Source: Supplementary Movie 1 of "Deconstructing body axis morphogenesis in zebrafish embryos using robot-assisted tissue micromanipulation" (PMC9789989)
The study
The authors build a robotic microsurgery platform to cut and perturb the tails of zebrafish embryos, then follow the notochord, presomitic mesoderm, somites and segmentation clock by time-lapse imaging to test how tissues contribute to body axis elongation and segmentation.

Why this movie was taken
It is part of the basic description of the tail explant, before further operations. The tail (from somite 11 to the end of the tailbud) was cut from a 15-somite stage embryo with robot-held microscissors; explants typically start with about five formed somites and also contain notochord, presomitic mesoderm and tailbud. Explants were left 30 min to 1 h to heal, then imaged at 28 °C in wells moulded in agarose. Single bright-field panel, no fluorescent marker shown; the genotype of this sample is not stated. The printed clock (read as h:min) runs from 00:00 to 05:00 over 61 frames, so about 5 min per frame. Scale bar 100 µm.

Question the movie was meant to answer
What happens to the size, shape and internal tissue organisation of a tail explant once it is separated from the anterior part of the embryo?

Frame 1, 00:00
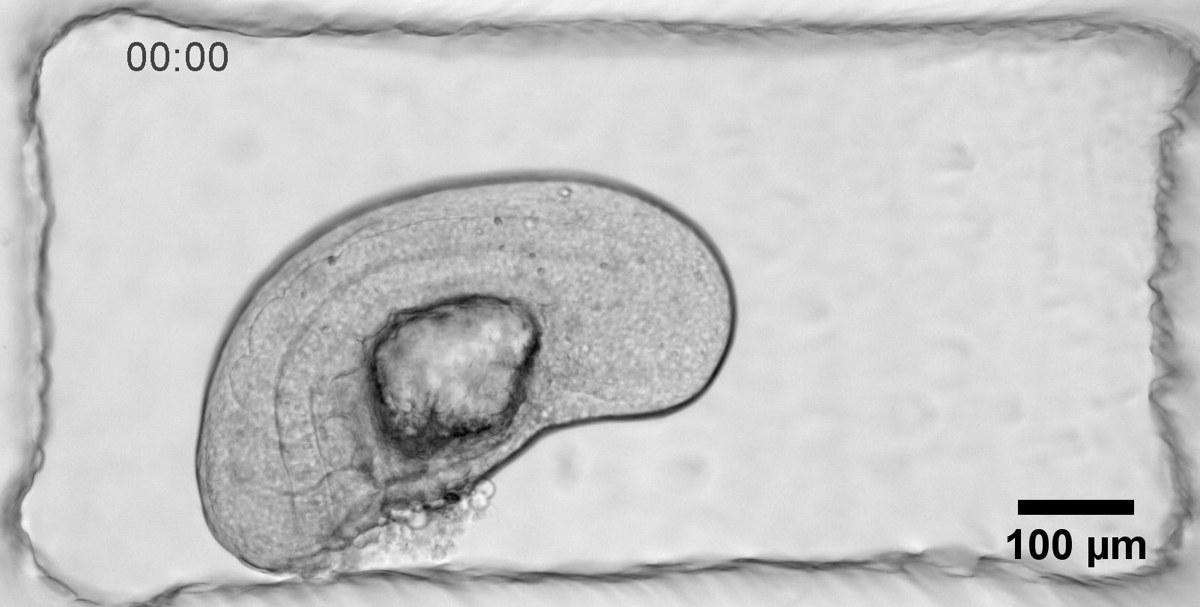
This is a zebrafish tail isolated from its head, trunk and most of its yolk, carrying the tissues that build the posterior body. In the intact embryo, the presomitic mesoderm is cut into somites by a segmentation clock and a maturation gradient, with a new boundary roughly every half hour at 28 °C. From about this stage that mesoderm lengthens largely by narrowing and packing its cells more densely, with little volume growth and a late contribution from tailbud progenitors (PMC7612712). The notochord extends between the paired mesodermal columns; in other work its cells later swell with vacuoles and stiffen the axis. The experiment asks whether these activities continue without anterior tissue, and how the tissues share the work of elongation and shaping.

The explant is compact and strongly bent, with a broad, rounded tailbud at its free end. Two smooth boundaries mark the notochord, which curves along the axis and loses definition toward the tailbud. Near the cut, rounded somites with fine clefts flank it, while the mesoderm farther back is still unsegmented. The cut end sheds rounded cells and debris, but the rest of the outline is smooth, so the epidermis looks continuous there; wound closure is probably well advanced. The dark-rimmed region within the concave side may be retained yolk or a pocket enclosed during healing; bright field alone cannot decide. The bend probably reflects the tail's original wrap around the yolk plus wound contraction.

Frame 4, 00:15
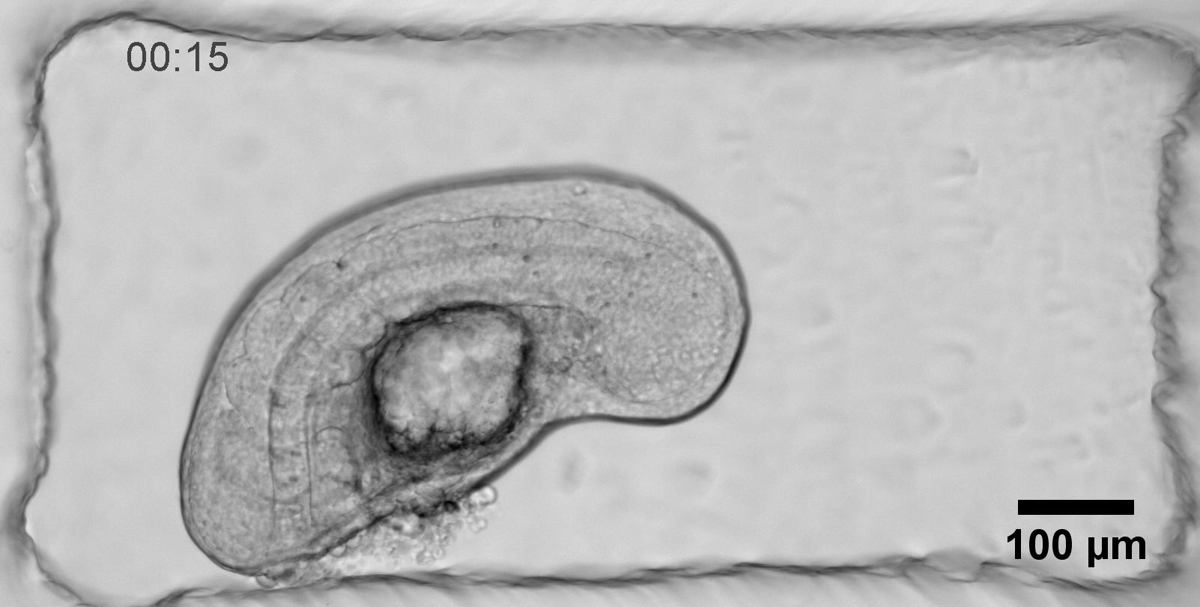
The isolated tail is already reshaping along its axis: within 15 minutes its long dimension grows by roughly 20–25 µm, with both the cut end and the tailbud moving outward. The notochord's flanks run straighter near the cut and its cross-striations are easier to see, fitting thin cells stacked like coins. Part of this clarity could be a focus change. The early lengthening probably combines relaxation of the bend with active tissue extension; outline alone cannot separate them.

Opening at the cut end is not occurring. Its margin becomes smoother and straighter while the shed cells stay outside, consistent with continued epidermal sealing and tightening. The dark-rimmed inclusion rounds slightly, as yolk or an enclosed pocket would under surface tension or compression from surrounding tissue. The tailbud is set off by a deeper ventral notch, so straightening is not uniform. Existing somite clefts persist, but I see no definite new boundary, unsurprising in less than one expected segmentation cycle.

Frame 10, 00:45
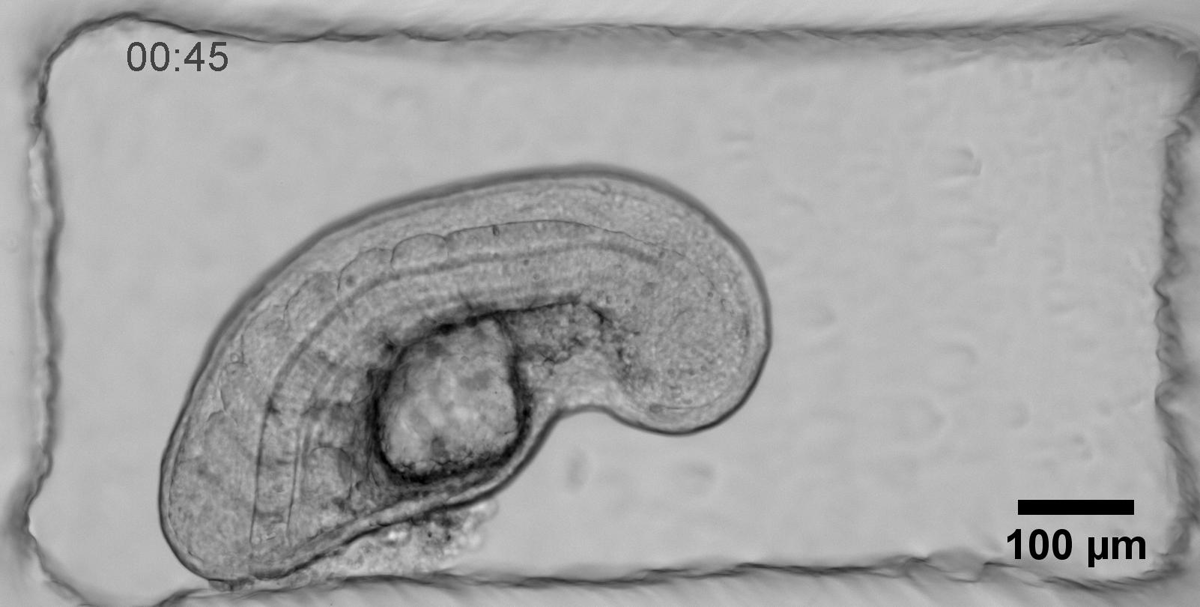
The explant is probably continuing to segment its mesoderm without the anterior embryo. The dorsal margin of the mesoderm flanking the notochord was almost smooth at 00:15. It now carries a row of rounded blocks separated by clefts, which became distinct first nearer the cut and then toward the tailbud. In somite formation generally, cells at a new boundary epithelialize and round up while matrix assembles in the cleft. About one new boundary is expected in 30 minutes, so the two or three clefts that became clear probably include older boundaries deepening or coming into focus.

The explant lengthens by roughly 35 µm more, at both ends. The notochord's edges can be followed farther toward the tailbud, consistent with axial tissues extending together. The ventral notch deepens, so the tailbud is becoming a distinct projection. Behind the inclusion, ventral tissue turns darker and more granular, perhaps remodelling yolk-associated tissue or dying cells. The cut margin stays smooth and closed.

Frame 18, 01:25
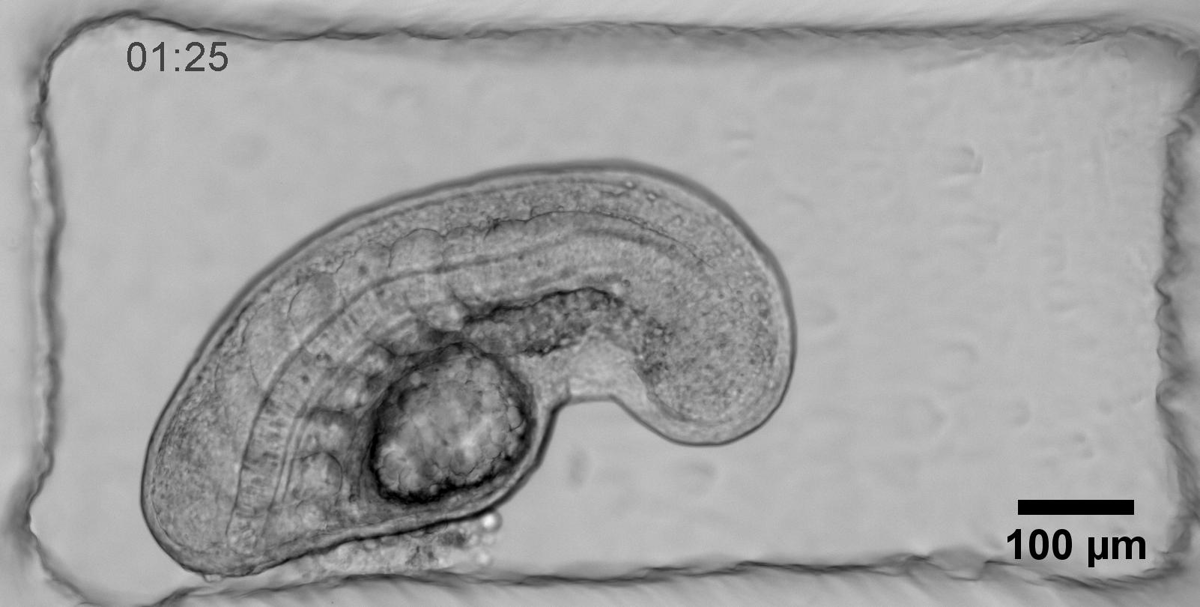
The isolated tail keeps elongating and very probably segmenting without anterior tissue. Its long dimension grows by about 35–40 µm in 40 minutes, near 1 µm/min versus about 1.5 µm/min in the first quarter hour. That fits a fading early relaxation over a steadier tissue-driven extension. The tailbud advances and projects further behind the deepening ventral notch. Behind the last deep cleft, two shallow dents now notch the dorsal margin about 40 µm apart, one somite length each. That is close to the pace expected of the clock, although focus leaves the exact moment of each boundary uncertain.

The stacked notochord cells stand out more clearly near the cut. At the notochord's very tip, beyond a distinct cross-wall, small rounded profiles now replace the stack. They could be the first vacuoles or cells injured by the cut. The inclusion rounds up and draws away from the axis, while neighbouring somites bulge ventrally beside it. Rounded, globule-like profiles now fill its edge, which favours retained yolk over a fluid pocket, though cells lining it could look similar. Behind it, the granular ventral tissue stretches into a band along the axis, probably carried by that elongation; its identity remains unclear.

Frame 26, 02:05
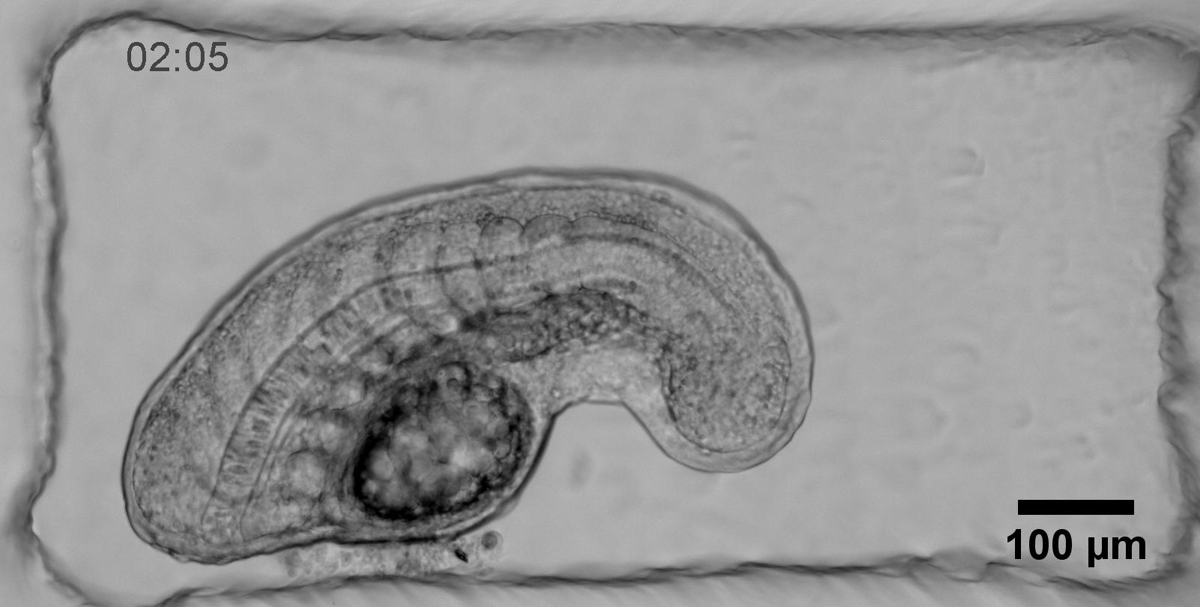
The isolated tail keeps extending, and its segmentation can now be followed boundary by boundary. The two shallow posterior dents have become full clefts with rounded blocks between them, and by 01:55 one more appears a somite length farther tailward. Three boundaries have therefore become visible since 00:45, about one per 25 minutes, close to the half-hour cycle expected at 28 °C. Better focus may have hastened when each was seen. The older clefts now run from the dorsal edge past the notochord, fitting boundary cells epithelializing.

Length grows by about 30–35 µm. The mesoderm already cut into blocks keeps its length, near 160 µm, so the gain comes from tissue behind it and from the anterior part swinging straighter.

Around the tailbud, a clear rim now separates the skin from the denser mesenchyme, possibly an early median fin fold, which in intact embryos begins at about 18 hours (PMC4482254), near this explant's age. Banded notochord cells are visible farther tailward, and the rounded profiles persist at the cut tip.

The inclusion gradually darkens and fills with coarse globules, probably as retained yolk breaks up or reorganizes. The ventral band resolves into rounded cell-like bodies; its position would suit the posterior blood-forming region, though dying cells or yolk fragments remain possible.

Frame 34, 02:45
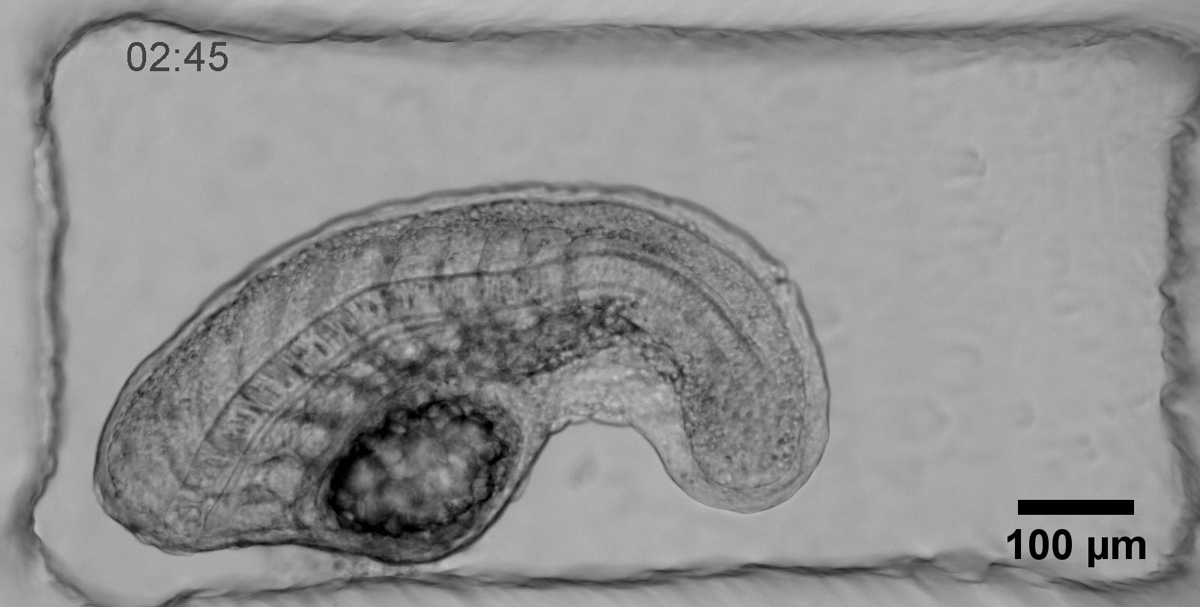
The isolated tail is lengthening its tissue mainly behind the segmented mesoderm. Between 02:05 and 02:45 the blocks already formed keep their length, near 155–160 µm, whereas the stretch from the newest clefts to the tail tip grows by roughly 25 µm and the tip advances about 35 µm around the ventral curve. The rounded bud becomes a longer projection. The explant also gains nearly 40 µm end to end, but about two thirds of that comes from the cut end swinging outward and up as the whole tail turns and slightly straightens, so outline length alone overstates anterior growth.

The most recent dorsal cleft deepens until it crosses the notochord, as a maturing boundary would. No further one is clear behind it, perhaps for lack of focus as the blocks' tops flatten.

Notochord banding becomes conspicuous much farther tailward, fitting an anterior-to-posterior wave of maturation. At the cut tip the rounded profiles become better outlined, stronger candidates for early vacuoles than the pale spaces between bands.

The skin stands farther from the dorsal tissue and the clear ventral tissue broadens, strengthening the case for fin-fold formation, though fluid beneath the epidermis could contribute. The globular inclusion becomes flatter and shifts ventrally, bulging the body wall. The rounded ventral cells spread into a less sharply bounded band toward the cut.

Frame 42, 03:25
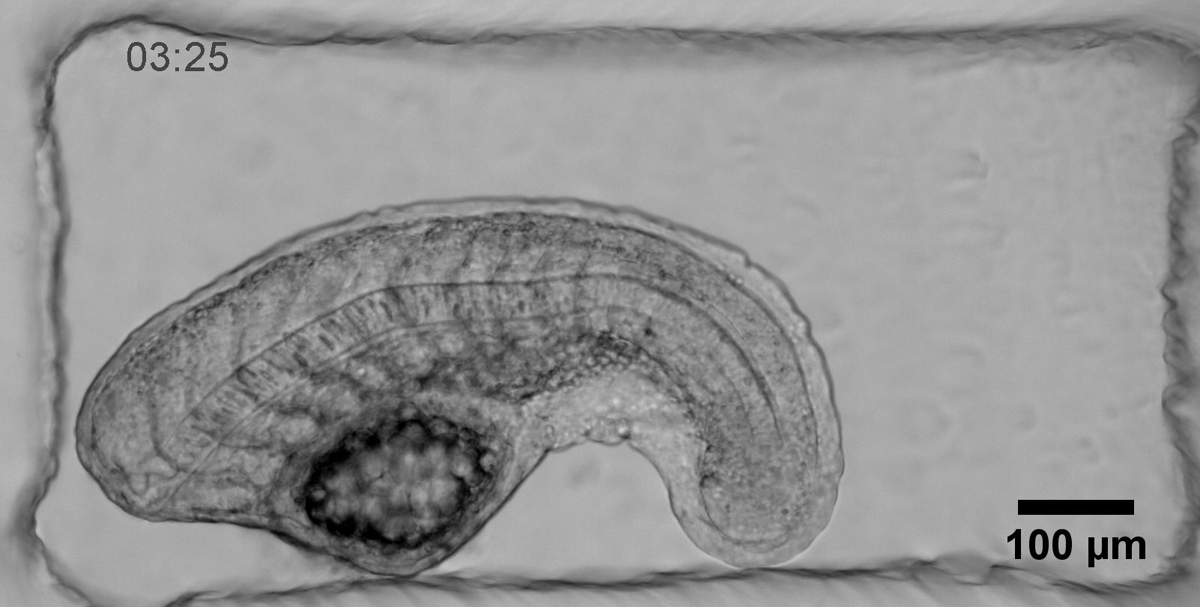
The isolated tail keeps extending posteriorly, but its tip displacement no longer measures growth alone. The tip moves about 45 µm further down its curve, while the explant's long dimension gains about 25 µm. Roughly a third of the tip movement comes in the final five minutes, when the cut end rises, the tailbud drops onto the well wall and the clefts between them shift together. All these shifts fit a rigid turn of about two degrees around the bulging inclusion, which already rests against the wall, so the tail is levered over by its own bulge. A muscle twitch is less likely, because nothing visibly bends. The wall could now begin to resist straightening.

Landmarks tracked within the tissue still separate behind the segmented blocks, by roughly 20 µm, while the blocks themselves do not lengthen; posterior tissue therefore extends apart from the tilt. The notochord's borders can be followed farther into the tail. At its cut tip, one of the rounded profiles has opened into a larger clear compartment, as an inflating vacuole or a swollen injured cell would. Anterior somite clefts remain oblique, perhaps early chevron shaping, but I cannot count new boundaries.

The clear rim widens around the tail tip, favouring fin-fold growth. Ventral dark tissue thins out, leaving rounded, cell-like bodies distinct along the inner curve; their identity remains unresolved.

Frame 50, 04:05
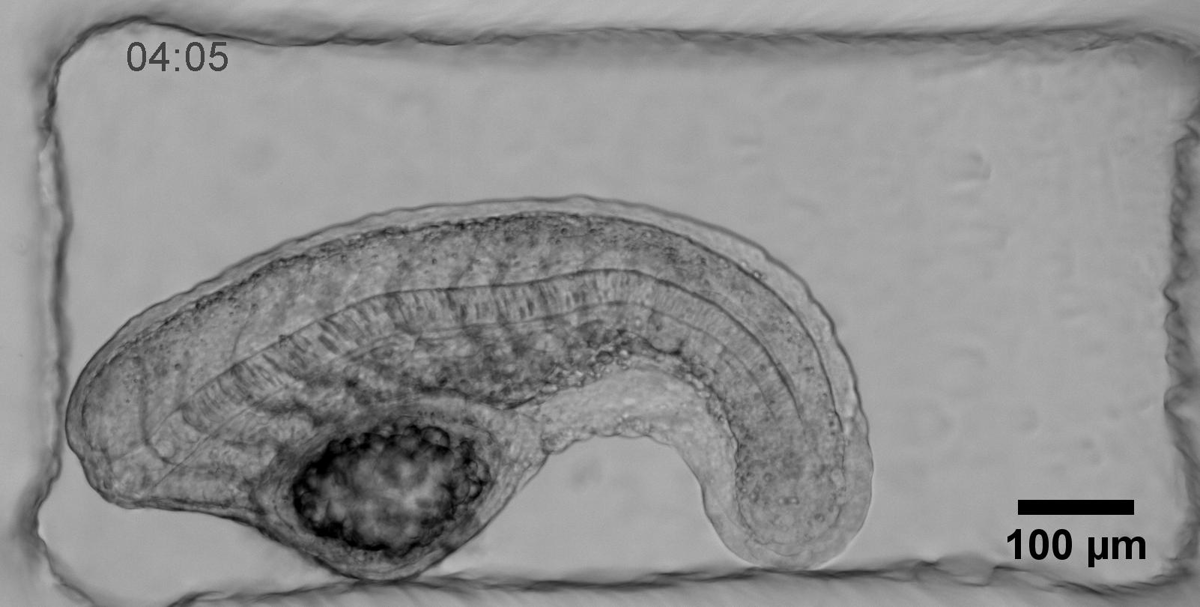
The isolated tail keeps elongating, and its curve now opens as well. The long dimension gains about 35 µm in 40 minutes, but the tip hardly descends; it shifts outward and the ventral hollow widens. The bend between the anterior notochord and the segmented stretch also opens, by about seven degrees. Continued axial extension, with the tip probably guided along the well wall, would explain this, so the wall redirects growth more than it stops it. The tilt persists, which favours a pivot over a brief contraction.

Segmentation has reached the bend. By 04:05 at least two clefts are visible beneath the notochord farther tailward than any boundary seen earlier, although focus may still hide others. Cross-banded notochord cells become visible around the bend toward the tailbud, supporting a tailward wave of maturation. Rounded clear compartments remain at the notochord's cut tip, with smaller ones now next to them on the tailward side.

The rounded ventral cells thin from a broad patch into a narrow string between the axial tissue and the clear ventral fold, probably drawn out by elongation. That position still suits blood or vessel precursors, but no flow is seen. A broader pale layer now surrounds the globular inclusion, fitting yolk enclosed by tissue, though fluid could contribute.

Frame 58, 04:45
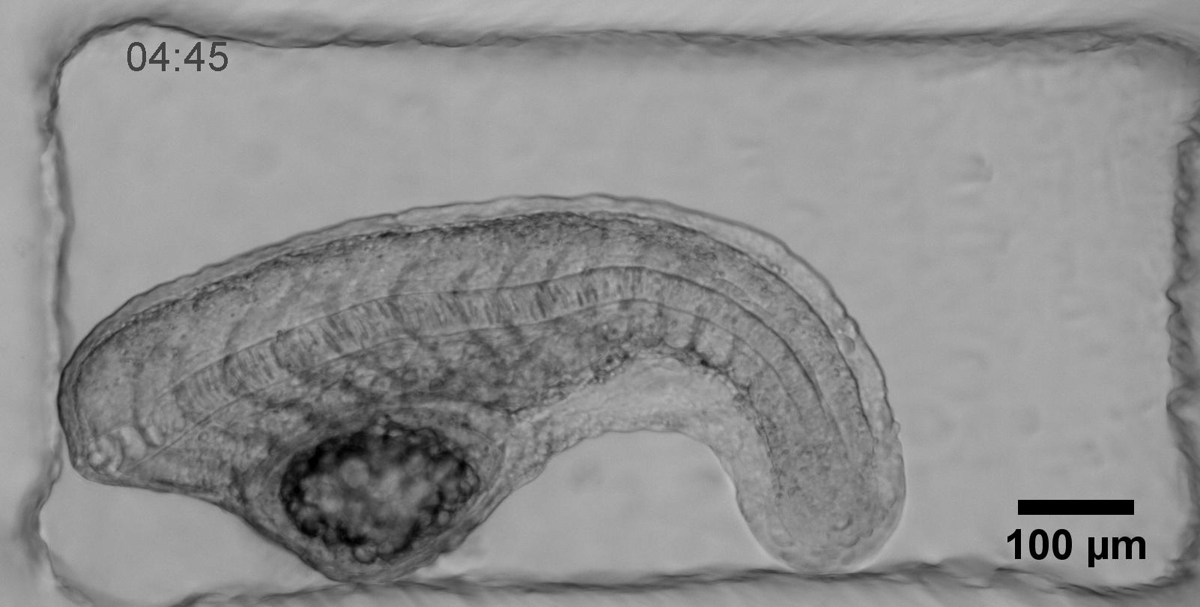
The notochord has probably begun inflating vacuoles at its anterior end. The rounded compartments beside the cut, first small and clustered, now stand in a clear row across the notochord, and smaller ones lead back to the still thin, stacked cells. That order fits the usual head-to-tail maturation, in which osmotic swelling against the notochord sheath stiffens and lengthens the axis. An older explant from the same study shows the same sequence, with large clear cells next to the cut grading into a banded stack. Swelling of cells damaged by the cut remains an alternative, and the turning end may bring them into better focus.

The explant lengthens by another 30–35 µm. Its cut end stops advancing by about 04:25, where it meets the well wall, while the tailbud keeps moving outward and the curve opens. The notochord near the cut does not measurably lengthen, whereas tissue behind the last visible clefts gains nearly 20 µm, so posterior extension probably depends on other cell rearrangements and growth. In intact embryos, too, tail elongation continues after anterior notochord cells are destroyed as vacuolation begins (PMC8327291).

Around the bend, at least three clefts now divide the mesoderm beneath the notochord into distinct blocks, supporting continued tailward segmentation, though focus contributes.

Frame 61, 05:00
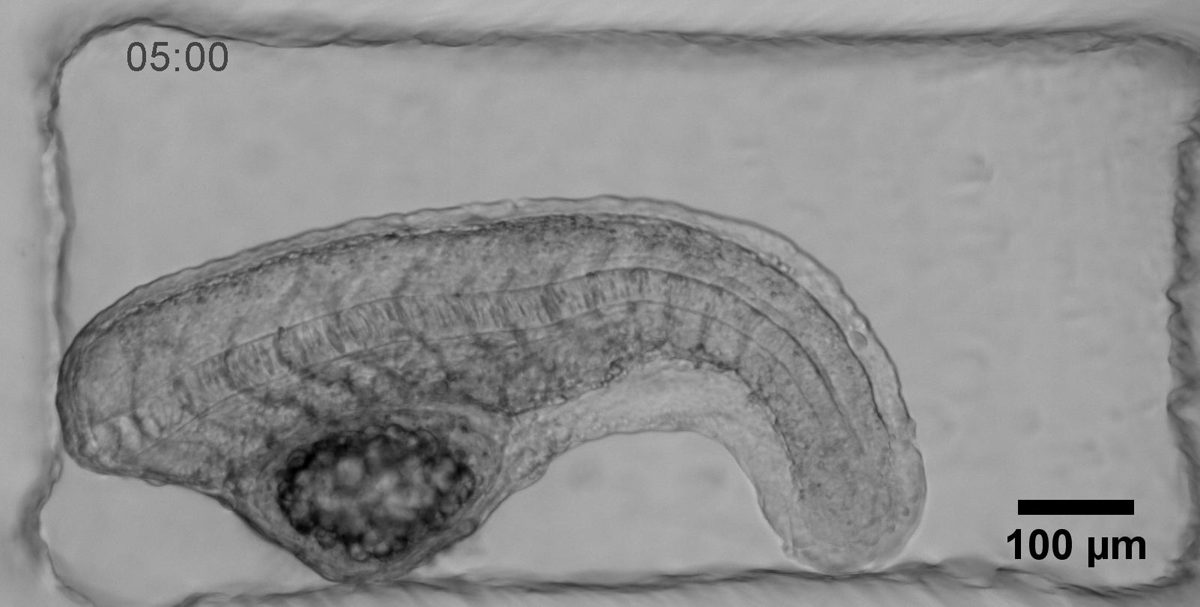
The isolated tail is still elongating at its posterior end after five hours without anterior tissue. The cut end stays against the well wall while the tailbud moves outward by nearly 20 µm in 15 minutes, faster than in the preceding 40. The somite clefts at the bend move only about 40% as far, so much of the displacement arises behind them, from posterior extension, further opening of the curve, or both. The tailbud now looks blunter where it presses along the wall, so outline increasingly mixes growth with confinement.

The blocks beneath the notochord keep their clefts, which now also mark the notochord's flank more sharply, but I see no definite new boundary, as expected in about half a segmentation cycle. The rounded compartments at the notochord's anterior tip persist: large clear ones lie beside the cut and smaller ones lead back to the stacked cells, together about 100 µm long. Their persistence argues against a momentary change of focus, though not against swelling of injured cells. Notochord, mesoderm and fin fold remain continuous and ordered along the axis, showing that this organisation can be maintained without the anterior embryo.

